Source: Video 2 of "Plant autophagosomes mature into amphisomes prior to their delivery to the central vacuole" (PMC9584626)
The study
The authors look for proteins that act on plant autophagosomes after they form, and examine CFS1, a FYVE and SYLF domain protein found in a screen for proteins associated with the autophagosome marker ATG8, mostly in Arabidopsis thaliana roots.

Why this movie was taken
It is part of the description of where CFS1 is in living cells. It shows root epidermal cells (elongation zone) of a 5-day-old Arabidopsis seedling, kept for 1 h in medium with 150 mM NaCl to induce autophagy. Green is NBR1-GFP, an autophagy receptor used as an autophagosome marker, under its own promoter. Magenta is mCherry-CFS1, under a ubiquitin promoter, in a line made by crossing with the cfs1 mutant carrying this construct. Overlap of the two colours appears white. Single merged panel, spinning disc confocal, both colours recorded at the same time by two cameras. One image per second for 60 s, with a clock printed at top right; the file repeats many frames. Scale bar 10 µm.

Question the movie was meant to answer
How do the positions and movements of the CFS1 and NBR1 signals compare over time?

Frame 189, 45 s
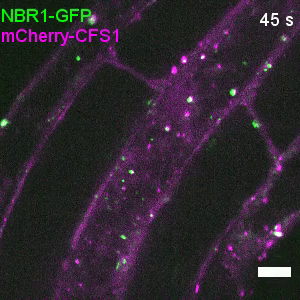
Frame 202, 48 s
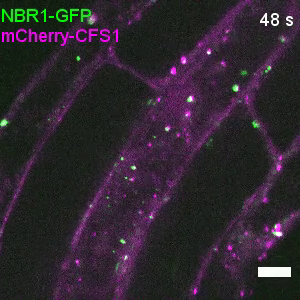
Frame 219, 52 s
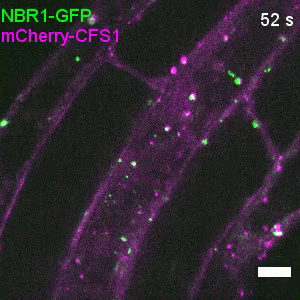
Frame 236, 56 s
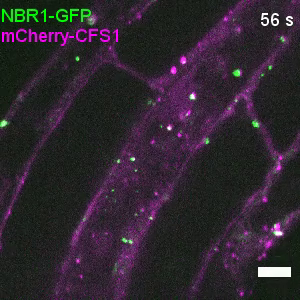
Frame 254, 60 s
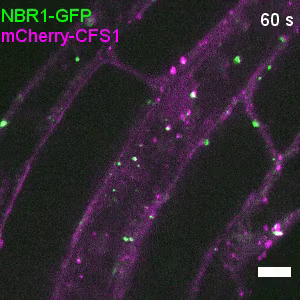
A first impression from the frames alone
An NBR1 body loses most of its visible CFS1 as it leaves the cortex for the region occupied by the vacuole. Seen: this body sits by the junction with clear CFS1 on one side until about 48 s. CFS1 then becomes faint while NBR1 stays bright, and by 60 s the body is several micrometres from the cell edge, in an area with little diffuse CFS1. The earlier notes treat the run and the CFS1 balance separately; their coincidence in time deserves a test. Inference: CFS1 could act at or tether to the cortex and be released before departure, or be left behind on the outer membrane during vacuolar delivery. A transvacuolar strand, thin cytoplasm over the vacuole, bleaching or tilt out of focus are all plausible. Persistent GFP does not favour long residence in an acidic lumen.

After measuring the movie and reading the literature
CFS1 signal fades as an NBR1 body moves
In one plant root cell, one large body carrying the autophagy receptor NBR1 lost roughly 40% of its relative signal for the partner protein CFS1 within seconds of leaving the cell edge, but it had shown an equally large fractional fall while nearly still, and most other moving bodies showed no such fall, so a link to leaving is not established.

What cannot be tested comes first: there is no tonoplast marker, z-stack, raw channel or series of aligned departures, so neither vacuolar entry nor CFS1 release can be shown from this movie.

What is seen is one event in one body. Its CFS1/NBR1 ratio stayed near 0.50 from about 33 to 50 s and fell to about 0.31 by 56-60 s, as it went from 3.6 to 8.9 µm off the edge line. The CFS1 sum fell 38%; the NBR1 sum, its unsaturated ring and the width did not. Bleaching is excluded, and the cortex adds no signal at the positions held just before departure. The first reader's 'most' is too strong, and 'CFS1 on one side' is a channel offset shared by other bodies.

Is the fall tied to leaving? The same body rose from 0.43 to 0.74 and returned to 0.49 while nearly still. Its largest fractional fall was equal in the two episodes, -0.46 parked and -0.45 at departure on a log scale. Early values include some cortical signal, so this comparison is imperfect. Of 6 other NBR1 tracks in the movie that moved at least 2.2 µm in 8 s, 5 showed no comparable fall (-0.12 to +0.40). The sixth (-0.97) lies among touching elongated puncta and is confounded. Against my reading, parked falls of this size are rare: 1 of 36 windows in this body and none in 10 of 12 other tracks; the two exceptions are a touching pair and a tiny cortical spot. So the departure fall is unusual, but it does not follow from movement in general.

In Video 4, one moving NBR1 body drops from about 7700 to 2300 in green and 2500 to 900 in magenta, with no lasting selective loss. Video 1 gave no equivalent departure.

The favoured cause, a CFS1 patch or neighbour turning away or separating, is inferred. Patchy CFS1 on partner bodies is on record in Fig. 7 C. The dark region is not shown to be vacuole: diffuse CFS1 there (42) exceeds neighbouring vacuoles (27-30), though no strand is visible.

The source paper reports co-movement in this video, partial overlap (Fig. S1 I), far fewer CFS1 than NBR1 puncta in vacuoles (Fig. 3), and a separation in Video 4. Fusion is described elsewhere as leaving the outer membrane with the tonoplast. Loss of CFS1 by delivery is therefore expected; this movie adds one time trace without a cause.

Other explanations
Tests needed but impossible with these files come first: tonoplast marker, z-stack, raw unsaturated channels, conA, many aligned departures. 1. Release of CFS1 at departure or maturation (about 18%): for, selective fall within seconds of the run, unusual in size; against, n=1, an equal fall without departure, 5 of 6 other movers and V4 without it. 2. Vacuolar delivery, with outer-membrane CFS1 lost to the tonoplast (about 10%): for, Fig. 3 B-C and no visible strand in time-averaged magenta; against, a directed run, GFP still bright, and local diffuse CFS1 (42) above neighbouring vacuoles (27-30), so the region is not shown to be lumen. 3. Focus, saturation or background (about 17% as main cause): for, haze falls from 55 to 42 and the NBR1 core is clipped; against, ring, width and empty-site tests. A focus change confined to a CFS1 cap is not excluded. 4. Bleaching: rejected (frame mean stable). 5. Dilution by the CFS1-poor NBR1 cluster that joins at 49-56 s: contributes to the ratio and could mask a small NBR1 fall, but the magenta sum itself falls.

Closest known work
Nearest: PMC9584626 (source, opened in passages). Same proteins, cells and stress; reports CFS1 under-represented in vacuoles relative to NBR1, and separation in Video 4. Left as new: only a per-second CFS1/NBR1 trace of one body, without a cause. PMC5561093 (opened, passages): cfs1 mutants accumulate ATG8 and NBR1; CFS1 on ESCRT-I endosomes; no CFS1-NBR1 time-lapse in the passages read. PMC7139740 (opened, passages): outer membrane joins the tonoplast at fusion (described for yeast), the inner becomes the autophagic body; plant fusion poorly understood; no CFS1 in passages read. PMC9663972 (commentary): tried, not in the open collection. PMC11187125 and PMC7270194: abstracts only, not opened. Searches in checks found no real-time loss of CFS1 from a plant autophagosome.

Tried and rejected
Bleaching. Whole-body defocus (width and unsaturated ring kept). Cortical background in the aperture just before departure (near zero). CFS1 sidedness (channel offset). Remnant at the departure site (none seen). Visible strand (none in time averages; a thin or out-of-focus one not excluded). Population trend of ratio with surrounding cytoplasm (rho 0.22, 274 non-independent detections partly from this body; goes in the direction of the first reader's idea but not used as proof). Gaussian fits gave unstable final CFS1 amplitudes, in the same direction as the fall, and were not used. Three reference seeds drifted and were dropped. My first wording that the parked change was larger is withdrawn: larger in absolute ratio, equal in fraction.

